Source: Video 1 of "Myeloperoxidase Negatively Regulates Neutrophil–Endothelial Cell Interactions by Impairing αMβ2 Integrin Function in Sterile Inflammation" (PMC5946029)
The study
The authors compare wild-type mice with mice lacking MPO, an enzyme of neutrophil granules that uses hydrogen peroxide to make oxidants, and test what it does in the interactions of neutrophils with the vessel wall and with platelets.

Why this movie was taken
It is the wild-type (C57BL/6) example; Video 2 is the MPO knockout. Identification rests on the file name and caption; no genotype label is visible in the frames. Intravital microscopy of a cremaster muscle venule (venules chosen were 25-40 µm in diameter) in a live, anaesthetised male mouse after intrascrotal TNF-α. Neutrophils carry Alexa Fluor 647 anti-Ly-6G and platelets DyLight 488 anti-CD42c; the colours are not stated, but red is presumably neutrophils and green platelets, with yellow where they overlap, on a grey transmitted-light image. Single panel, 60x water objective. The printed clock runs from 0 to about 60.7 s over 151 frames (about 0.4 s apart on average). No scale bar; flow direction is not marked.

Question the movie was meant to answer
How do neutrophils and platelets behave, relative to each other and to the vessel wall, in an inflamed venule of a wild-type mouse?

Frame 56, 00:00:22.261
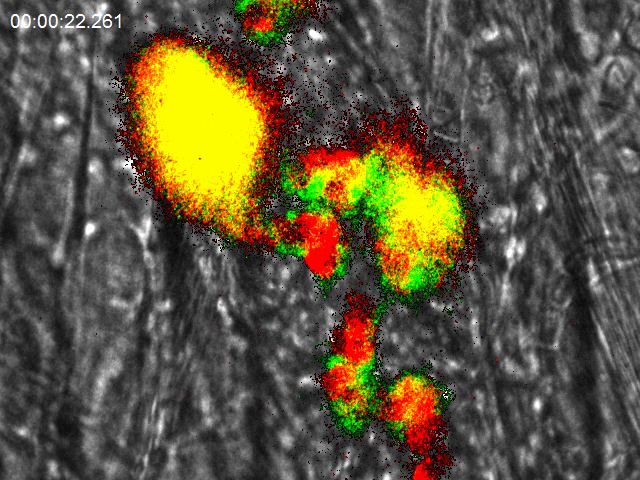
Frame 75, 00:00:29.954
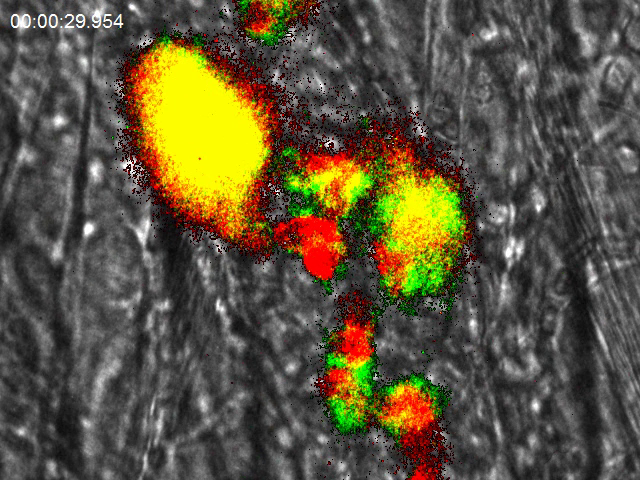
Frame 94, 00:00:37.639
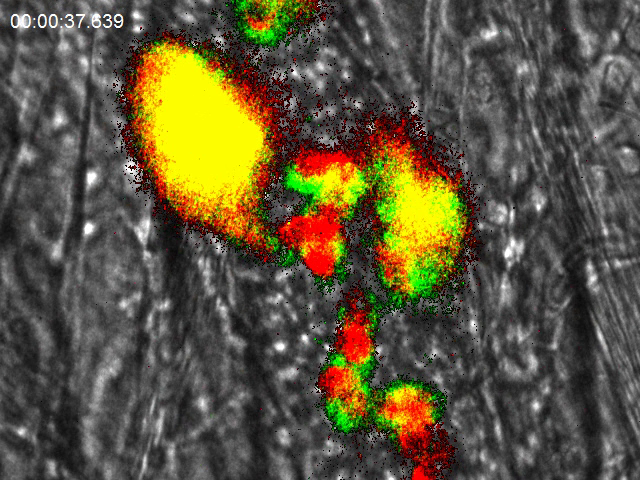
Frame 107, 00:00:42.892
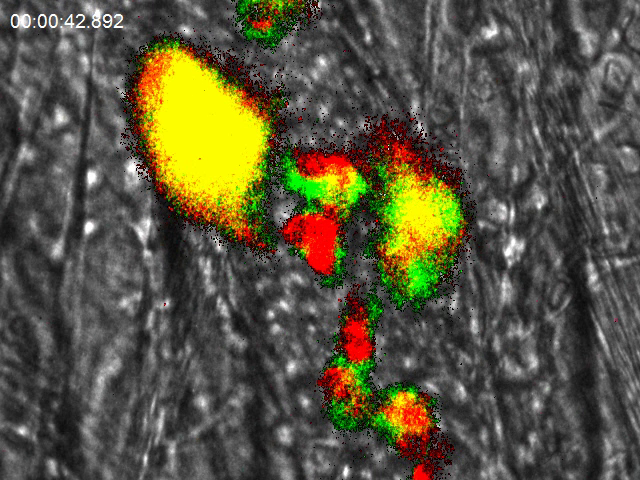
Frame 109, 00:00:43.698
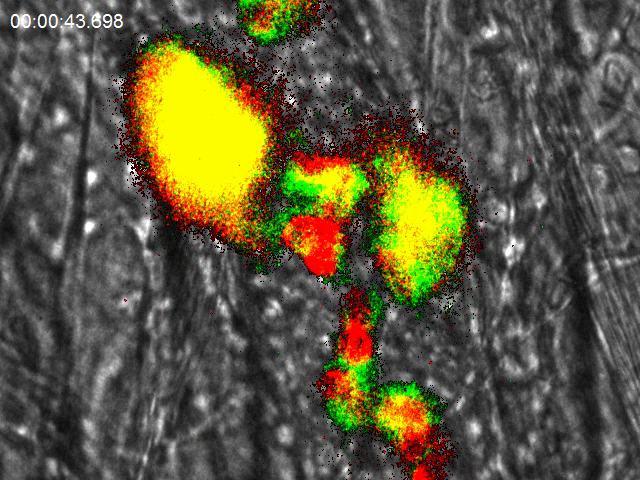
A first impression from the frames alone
Neutrophils that were already arrested gain platelet marker one after another while their neighbours stay level. Seen: CD42c is sparse on these three cells at the start and prominent at the end. The rise begins at about 22 s on the lowest round cell and mainly after 44 s on the nearly bare cell. The upper-edge cell goes from a mainly Ly-6G ring to mainly CD42c-covered. The upper small neutrophil and mixed cluster, already platelet-rich, change little, which argues against a simple field-wide gain change or Ly-6G bleaching. Known: arrested neutrophils can capture platelets through PSGL-1/P-selectin and Mac-1/GPIb. Inference: platelet loading may be a late step after arrest with its own timing in each cell, and may saturate. Alternatives are rotation of platelet-bearing surface into focus, or spread of signal from neighbours.

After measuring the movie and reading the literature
Platelet signal on settled neutrophils rises, unevenly
During one minute in an inflamed mouse vessel the platelet colour on three already-settled white blood cells grew about three- to eight-fold while four neighbouring objects grew 1.2- to 1.6-fold, but whether new platelets arrived or existing ones came into view is untested, and the authors already plot the overall build-up.

What cannot be tested comes first: no platelet was followed from the stream onto a cell, there is no z-stack or raw intensity, and arrest times are unknown. A late loading step after arrest, and saturation, therefore remain unshown.

What is seen: 3 of 3 named neutrophils gain platelet marker. The movie has abrupt two-colour brightness steps, so I compared frames in which the largest object's red is equal (x1.01). Green rises 3.3-fold on the lowest cell, 5.6-fold on the bare cell and 7.8-fold on the upper-edge cell; 4 of 4 comparison objects rise 1.2- to 1.6-fold. My first boxes for the bare and upper small cells were misplaced; the corrected ones support the first reader's statement that the upper small neutrophil changes little as a ratio (x1.42). Two results go against 'level': absolute gains overlap (bare +187, upper small +175, cluster +246), and three of the four comparison objects are clipped in 26-54% of green pixels.

The lowest cell's stated onset at 22 s is false. At frames 55-56 all 7 objects step up in both colours. In matched frames that cell rises gradually from before the step and makes about three quarters of its gain by 43 s, against about one third for the other two. So the bare cell's 'mainly after 44 s' holds, one cell is earlier, and the other two cannot be ordered.

The bare cell is the cleanest case. Two spots brighten steadily in place (6 to 222 and 6 to 195) while its red core moves only a few pixels; a third spot flickers. The lowest cell is ambiguous: its core shifts about 20 pixels, red falls to x0.74 and scattered green becomes a rim, which turning or refocusing would also produce. The upper-edge cell is cut by the frame, its green is strongest at the border and its red doubles, so material may be entering view.

In the one other movie, the knockout, isolated red cells stay without green and the mixed aggregate loses it; several of those cells are marked emigrated, so it is not a control.

The source paper prints this field at 0, 30 and 60 s and plots wild-type platelet signal per adherent neutrophil rising for 180 s; Methods call it platelet accumulation. Platelets joining already adherent neutrophils were shown in liver. What is left is unevenness between cells in one venule. Ordinary accumulation is my choice, about 55%; turning or focus is the main rival.

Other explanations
1. Turning, flattening or local refocusing that brings existing platelets into view: about 25% as main cause, near even for the lowest cell. For: core shift, falling red, patches turning into a rim. No optical sectioning is mentioned in the Methods passage read. Against: tissue drift 1-3 px and nearly constant sharpness; bare cell's fixed spots. Not excluded: no z-stack.
2. Neighbouring or outside platelet material spreading or entering: about 15%, mainly the upper-edge cell, cut by the frame, with most green at the border (top rows 24->195, red 29->109). Against for the bare cell: its spots are separate from the upper neutrophil.
3. Brightness or display change alone: about 5% for the whole rise, near certain for the abrupt 22 s onset on the lowest cell (7 of 7 objects step in both colours). A slow green-only drift could explain the x1.2 of the largest objects and would be magnified in dim cells by the display cutoff; this cannot be fully removed without raw data.
4. Late per-cell loading followed by saturation: not testable; clipping in 3 of 4 'level' objects (26-54% of green pixels) could mimic saturation. The pair, only 4% clipped, does not saturate: it rises x1.6 in the low state.

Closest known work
Nearest: PMC5946029 (source, opened): same movie, bulk platelet accumulation per adherent neutrophil over time. Left as new: only the unevenness between single cells.
PMC3176312 (opened): LPS-treated mouse liver, platelets interact mainly with neutrophils already adherent and form aggregates as large as them. Same order of events; other organ and stimulus.
PMC9738100 (opened): same TNF-alpha cremaster setting, counts platelet-neutrophil complexes and platelets per complex; no per-cell time course in passages read.
PMC5116072 (opened): activated platelets adhere to intravascular neutrophils via P-selectin/PSGL-1; lung infection.
PMC6971330 (review, opened): Mac-1 binds platelet GPIb-alpha.
PMC12867151 (opened): platelet-neutrophil contact through PSGL-1 in arthritic joints, Mac-1 dispensable there.
Searches for the laboratory's AKT2 and NOX2 papers and for polarised microdomains found no open copy.

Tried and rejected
My own first boxes for the bare and upper small cells: misplaced, replaced in a check. Repeated frames: none (minimum frame difference 15). Drift: 1-3 px. General red bleaching: largest object stable (x1.01). Field-wide brightness as the whole cause: rejected; as cause of the 22 s onset: accepted. A full order of the three cells: not supported, half-rise about frames 62-86 for lowest, 103-104 upper-edge, 109-110 bare, the last two beside a brightness step. Individual platelet capture: not followed. One recalled identifier was not open.

